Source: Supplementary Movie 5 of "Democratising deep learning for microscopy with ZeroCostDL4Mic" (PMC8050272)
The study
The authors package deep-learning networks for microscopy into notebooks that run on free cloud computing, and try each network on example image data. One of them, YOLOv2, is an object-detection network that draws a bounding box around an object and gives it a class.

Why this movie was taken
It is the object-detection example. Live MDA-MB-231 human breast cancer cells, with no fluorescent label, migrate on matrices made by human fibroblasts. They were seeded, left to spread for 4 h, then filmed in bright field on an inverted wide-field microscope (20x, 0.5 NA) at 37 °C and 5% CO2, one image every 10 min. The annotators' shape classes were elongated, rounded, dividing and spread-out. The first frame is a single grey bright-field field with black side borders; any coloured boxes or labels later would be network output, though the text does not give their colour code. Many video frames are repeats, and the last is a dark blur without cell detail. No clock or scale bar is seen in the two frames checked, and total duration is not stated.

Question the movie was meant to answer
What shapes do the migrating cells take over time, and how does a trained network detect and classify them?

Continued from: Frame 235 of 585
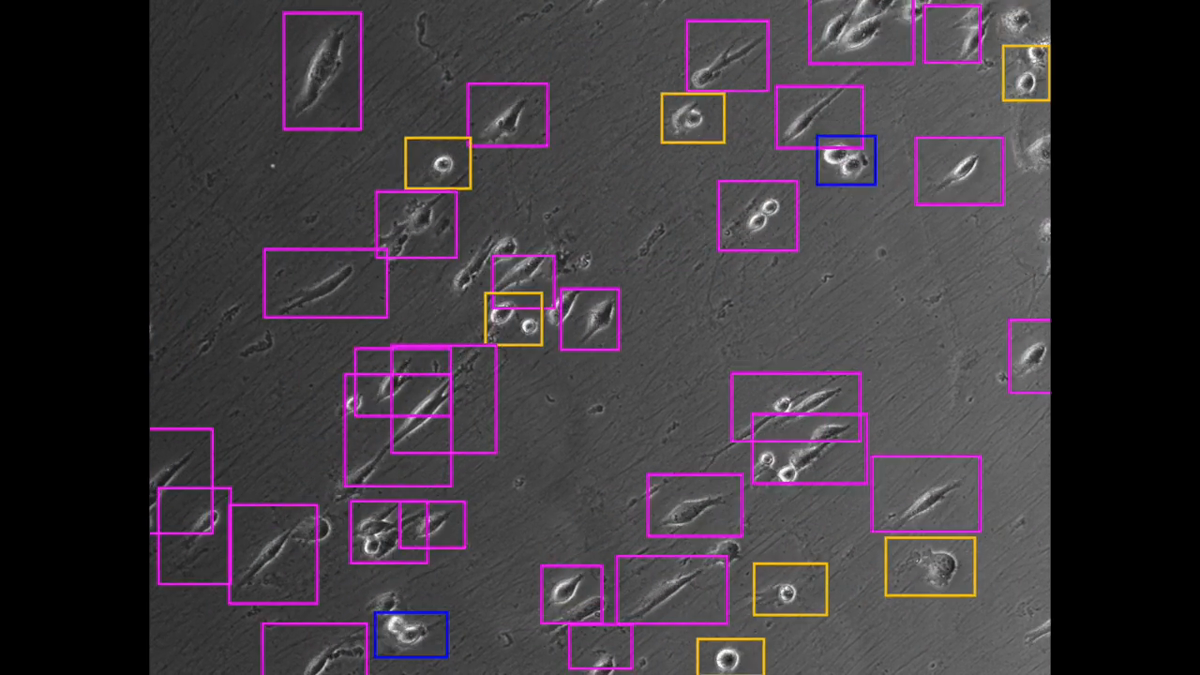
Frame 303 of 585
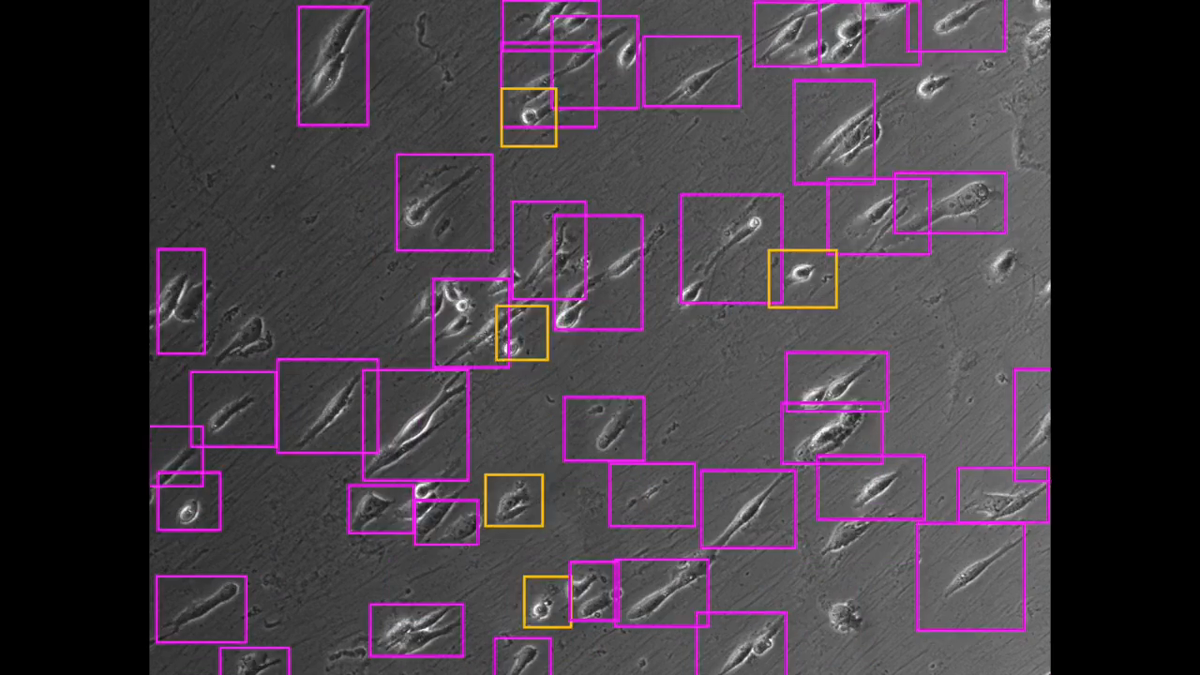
The cells keep cycling through shapes, and several complete a whole division. At the upper left, a spindle loses its processes and becomes a bright sphere, stays round for about four recorded images, gives way to two touching round cells, and is replaced in the same place by elongated cells along the fibrils. In other adherent cells, mitotic rounding combines adhesion loss, cortical actomyosin tension and osmotic swelling; the daughters then rebuild adhesions, here probably guided by the matrix. The present elongated outline seems to hold two narrow, closely packed bodies, probably both daughters. Here the labels follow the sequence, from elongated to rounded, dividing and back.

The fan-edged cell at the lower right does the same. It draws in its flat margin, becomes a smooth sphere, splits into two equal bodies labelled dividing, and its daughters then spread with broad, ragged edges before at least one stretches into a spindle along the fibrils. Its final retraction was thus preparation for mitosis, while its fan-like edge is probably simply how such a cell spreads.

Migration is uneven. The long spindle at the left stays in place while smaller neighbours change position and shape around it, so being elongated does not mean moving fast. Most detected cells are now elongated, and none is labelled dividing.

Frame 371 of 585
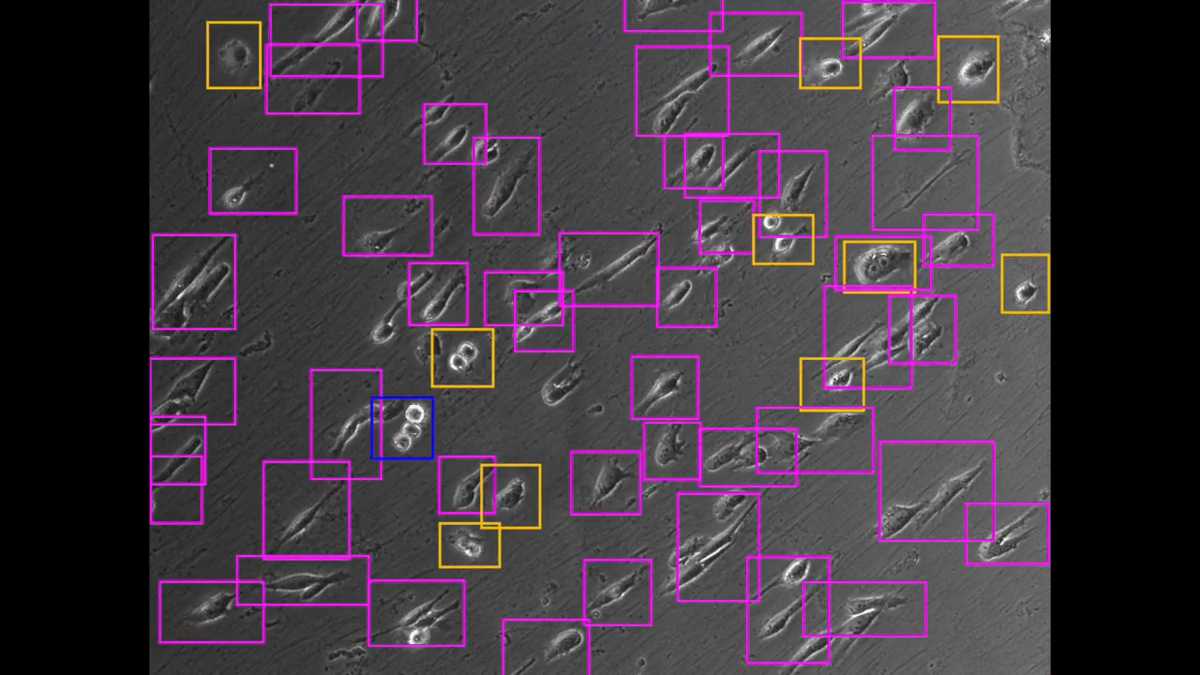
The cells keep dividing while others crawl along the matrix. The long spindle at the left proves to be two cells lying side by side. One rounds into a bright sphere and stays round, while its partner keeps its spindle shape beside it, then also rounds up, so that two spheres touch. The partner's sphere is then replaced by two smaller ones, while the first holds its place and does not divide. The three round bodies now there are therefore best read as one arrested or slow sphere plus two new daughters, not a three-way division.

Right of centre, the site of another elongated cell holds a sphere, then two matching spheres, then elongated cells, the daughters probably rebuilding adhesions and polarising along the fibrils. A third round cell, near the left-hand trio, is replaced by an equal-looking pair, and a fourth, just below, also splits.

The labels do not follow these divisions reliably: matching pairs are called rounded, while dividing is given first to the two touching spheres, before either had split, and then to the trio. The broad, flat cell at the right is boxed as both rounded and elongated. The field looks more crowded, probably through division plus cells entering.

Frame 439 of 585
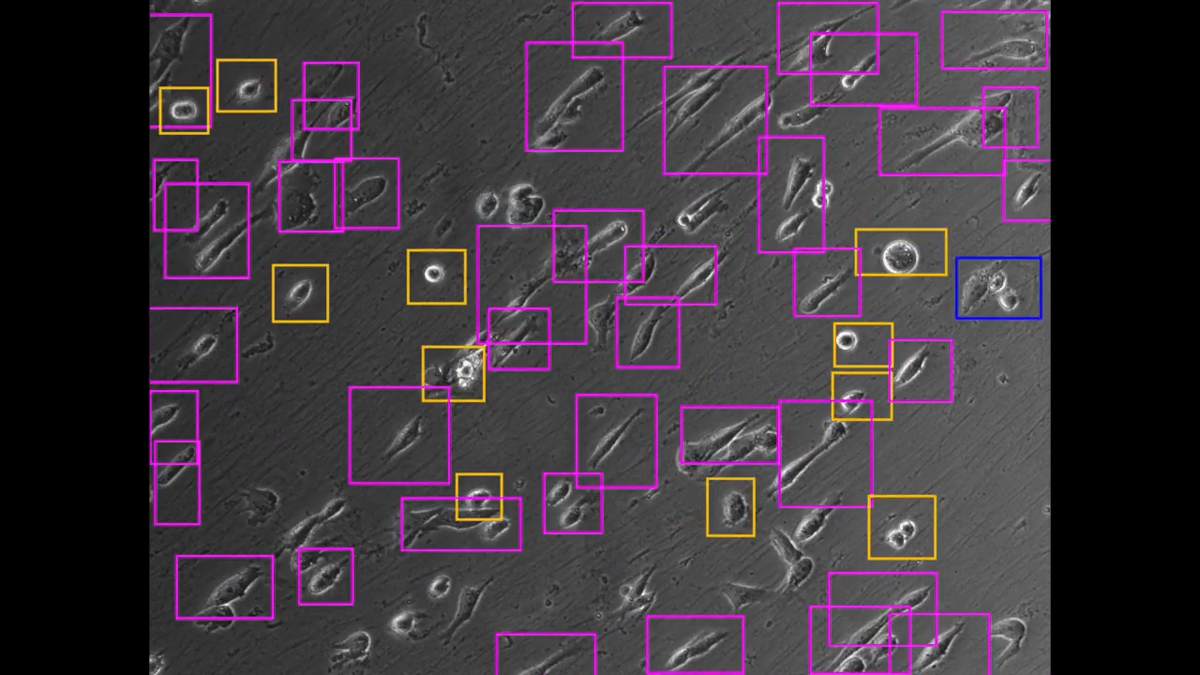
The cells divide, respread and crawl, but one of them is now probably dying. Of the three touching round bodies at the left, the two smaller daughters spread into elongated cells along the fibrils. The third, already round for several recorded images without dividing, turns lumpy and does not respread. Persistent blebbing of this kind suggests apoptosis, in which actomyosin contraction pushes membrane out where it has detached from the cortex; the long rounding beforehand makes a failed mitosis a likely trigger, though no marker reports it. The clump shifts along the fibril axis with its neighbours, so they probably carry or drag it. The network has no class for death and calls it first elongated, with those neighbours, then rounded.

A small cell nearby withdraws its tail and stays round and nearly fixed, perhaps delayed in mitosis or dying. At the right, the broad, flat cell, in which two round, nucleus-like bodies can be made out, pulls in its margins and becomes an unusually large sphere, roughly twice as wide as neighbouring round cells. It has probably rounded for mitosis, and its size suggests extra DNA content. The matching pair at the lower right is again called rounded.

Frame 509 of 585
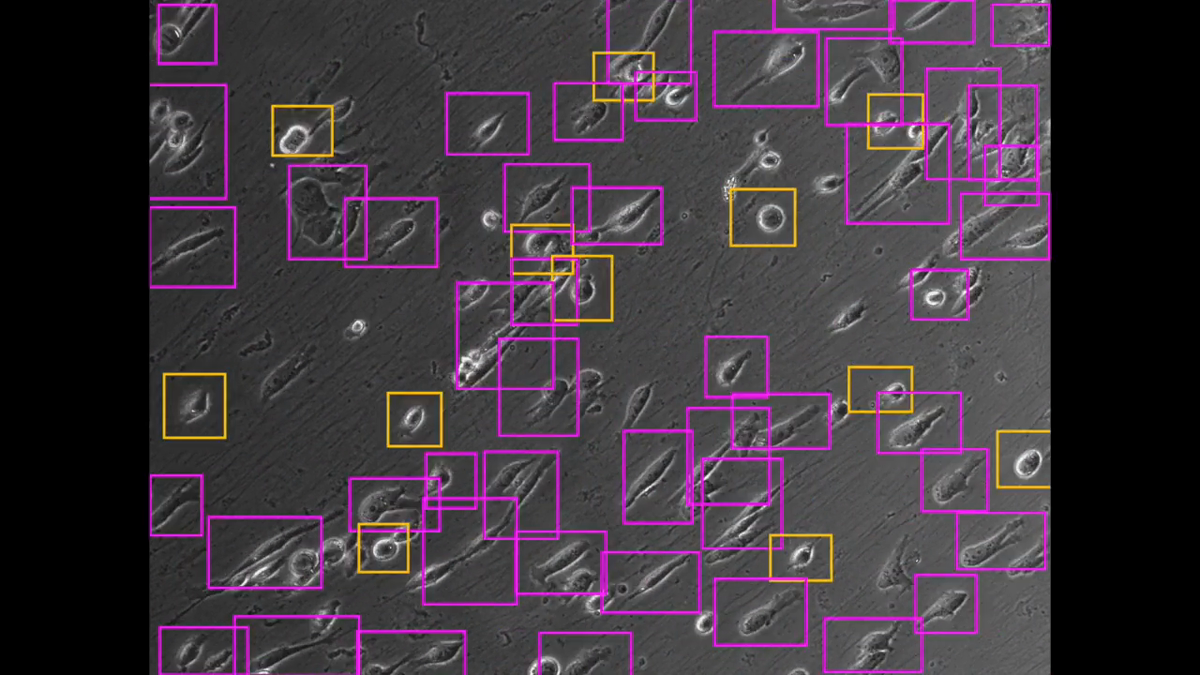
The cells continue to round, divide and respread, and two uncertain spheres now prove mitotic. The small sphere near the blebbing clump becomes a doublet, then two separate bodies, so it was dividing rather than dying. One daughter probably flattens, while the other seems to become a small sphere that then moves off along the fibrils. The unusually large right-hand sphere splits into two large bodies, labelled dividing, which then flatten and stretch.

At the upper left, a broad, flat cell contracts into a large sphere, which is replaced from one recorded image to the next by three touching round bodies of similar size, then by broad, flattened cell material. The spindle beside it is still visible, so it did not supply the third body. This is probably a three-way division; in other work about 35% of MDA-MB-231 cells carry extra centrosomes (PMC12121739), which can create extra spindle poles. The network leaves the trio unboxed.

The lumpy clump still does not respread, consistent with death. It stays nearly fixed while the spindles beside it extend and change position along the fibrils, which weakens my suggestion that neighbours drag it.

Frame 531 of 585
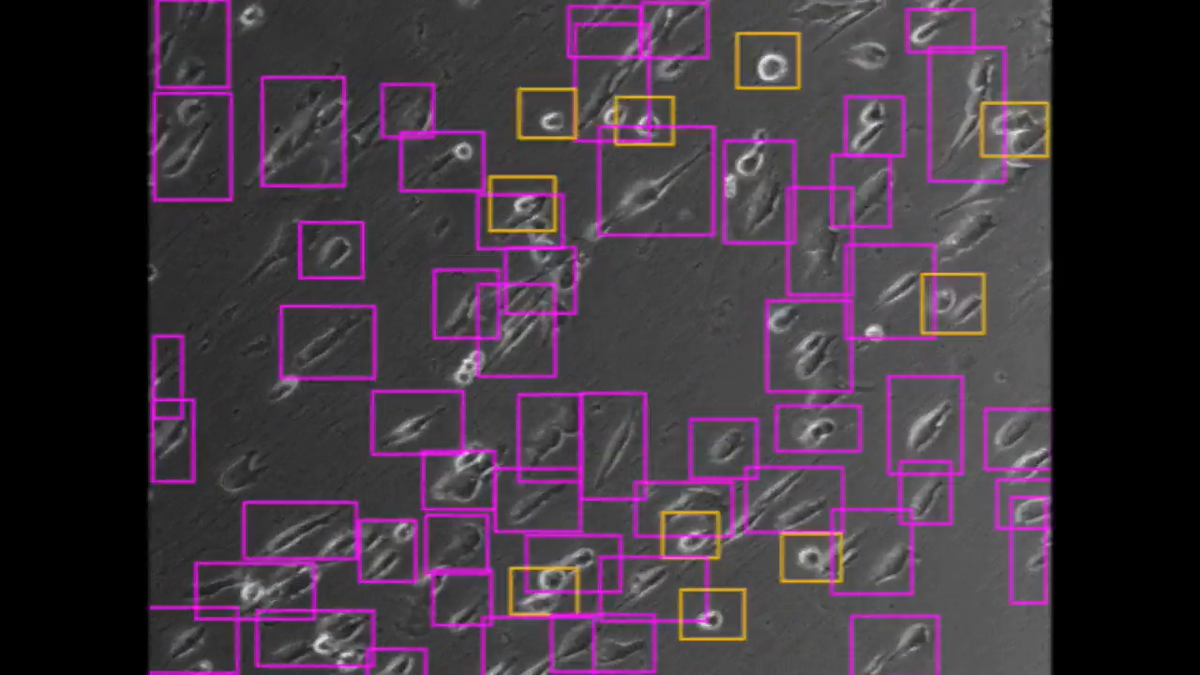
The cells show how differently round bodies can behave. In the left-centre gap, a spindle and a small bright sphere, probably a daughter from the earlier division there, travel toward each other along the fibrils, meet and pass. The sphere was already moving at a similar pace before contact, continues in the same direction over or beside the spindle's body, and draws out into a short elongated shape beyond its tail, while the spindle crawls the opposite way. It is therefore probably a living, weakly spread cell migrating under its own power rather than a passive fragment carried rearward. Neither cell reverses, so any contact inhibition here is weak; on narrow tracks, colliding cells can likewise reverse, stick or walk past one another (PMC5161303).

Just below, a round cell flattens, rounds again, then re-elongates without yielding a pair, probably because adhesion and cortical contractility shift. Rounding alone therefore does not mean mitosis.

At the lower left, a sphere becomes two touching cells, correctly labelled dividing; one then spreads while the other stays round. At the upper left, a dumbbell and the two spheres it yields are called rounded instead, before they elongate. Nearby, the broad material left by the probable three-way division resolves into several flat cells, compatible with three daughters, though neighbours confuse the count. The lumpy clump still does not respread.

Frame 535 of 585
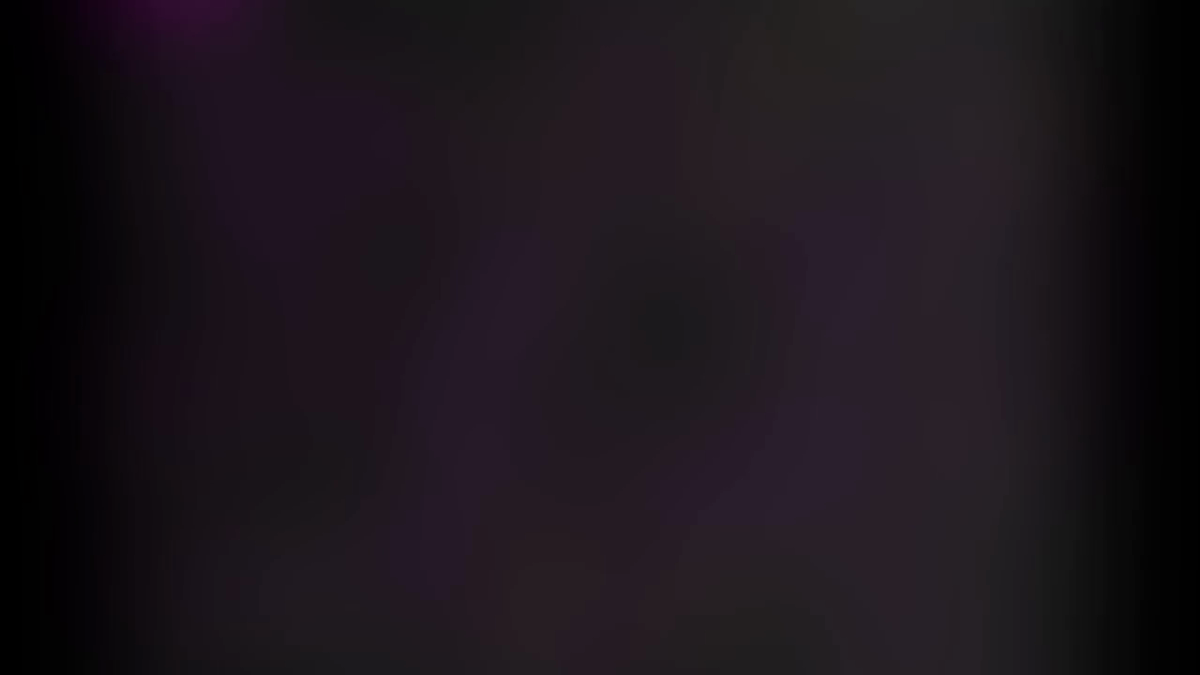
The cells show nothing new here: the recording ends, and the whole field, together with the network's boxes, blurs and darkens at once over a few frames. This is a closing fade, not detachment, death or loss of focus caused by the cells, so it says nothing about their fate.

The last clear view is therefore the endpoint. Most cells are spindles lying along the fibrils, with round cells scattered among them and open matrix still between loose groups. This fits a weakly cohesive, mesenchymal-like population in which matrix guidance keeps restoring the elongated shape after cells round up or divide. No box carries the probable dividing label at that point, but the remaining spheres could be early mitotic, temporarily rounded or dying, and their outcomes are now cut off. The lumpy clump had still not respread, so death remains the likeliest reading, though without a viability or caspase marker it is unproven.

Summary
MDA-MB-231 cells grip aligned matrix fibrils, probably through integrins, and use actin protrusion and actomyosin contraction to elongate and crawl along them. From frames 1 to 169 the movie holds one recorded moment, magnified and then shown whole again, with spindles, spheres and partly spread cells on the same fibrils; boxes appear at frame 85. By frame 235 the cells are migrating, lengthening and dividing. Through frame 303 an upper-left spindle and a fan-edged cell each round up, become a touching pair and are replaced by spreading daughters. By frame 371 most detected cells are elongated and the field is more crowded, through division and probably cell entry. By frame 439 one cell that had rounded without dividing is lumpy and probably dying, while an unusually large flat cell has become a sphere. By frame 509 that sphere has split in two and another large cell has probably divided three ways. By frame 531 one round cell has flattened and re-elongated without dividing, and the recording has faded by frame 535. About 95 recorded steps follow frame 170; if each is one 10-min interval, they cover roughly 16 h, and the upper-left cell's four-image rounding would last about 40 min.

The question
The movie answers the question partly. The cells take elongated, rounded, dividing and broad, flat shapes and switch between them: elongation along the fibrils dominates later, and rounding can precede division, re-elongation or probably death (frames 235–531). The network boxes many cells in three apparent classes, inferred as elongated, rounded and dividing; no fourth kind of box appears, so spread-out cells fall under other classes or stay unboxed. Its labels are single-image judgements. At frame 135 "dividing" marks an unequal pair whose division was not seen, while by frame 371 matching pairs are called rounded and one flat cell gets two labels. Some clear daughter pairs are unboxed and some boxes hold several cells. Without ground truth or a key, accuracy cannot be measured.

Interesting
First, one probable three-way division: a broad, flat cell contracts into a large sphere that is replaced in one recorded step by three similar round bodies, later flat cells (by frame 509). The neighbouring spindle stays visible. About 35% of MDA-MB-231 cells carry extra centrosomes (PMC12121739), and aneuploidy would be a risk. Confidence is moderate. The trio at frame 371 is different: one undivided sphere beside two daughters of its neighbour. Image labelled histones and centrosomes, and track the daughters.

Second, a spindle and a small round cell meet head-on along the fibrils and pass without either reversing (by frame 531). The round cell was already moving before contact, so it probably migrates rather than being carried. Confidence is high for the movement, moderate for the interpretation. Label membranes in two colours and score collisions on aligned and disordered matrices.

Third, cells repeatedly return to elongated shapes along the fibrils after rounding or division (frames 235–531), so the matrix may act as an external memory of polarity. Confidence is high for the alignment, moderate for the cause. Compare daughters on aligned and disordered matrices, with and without integrin β1 blockade.

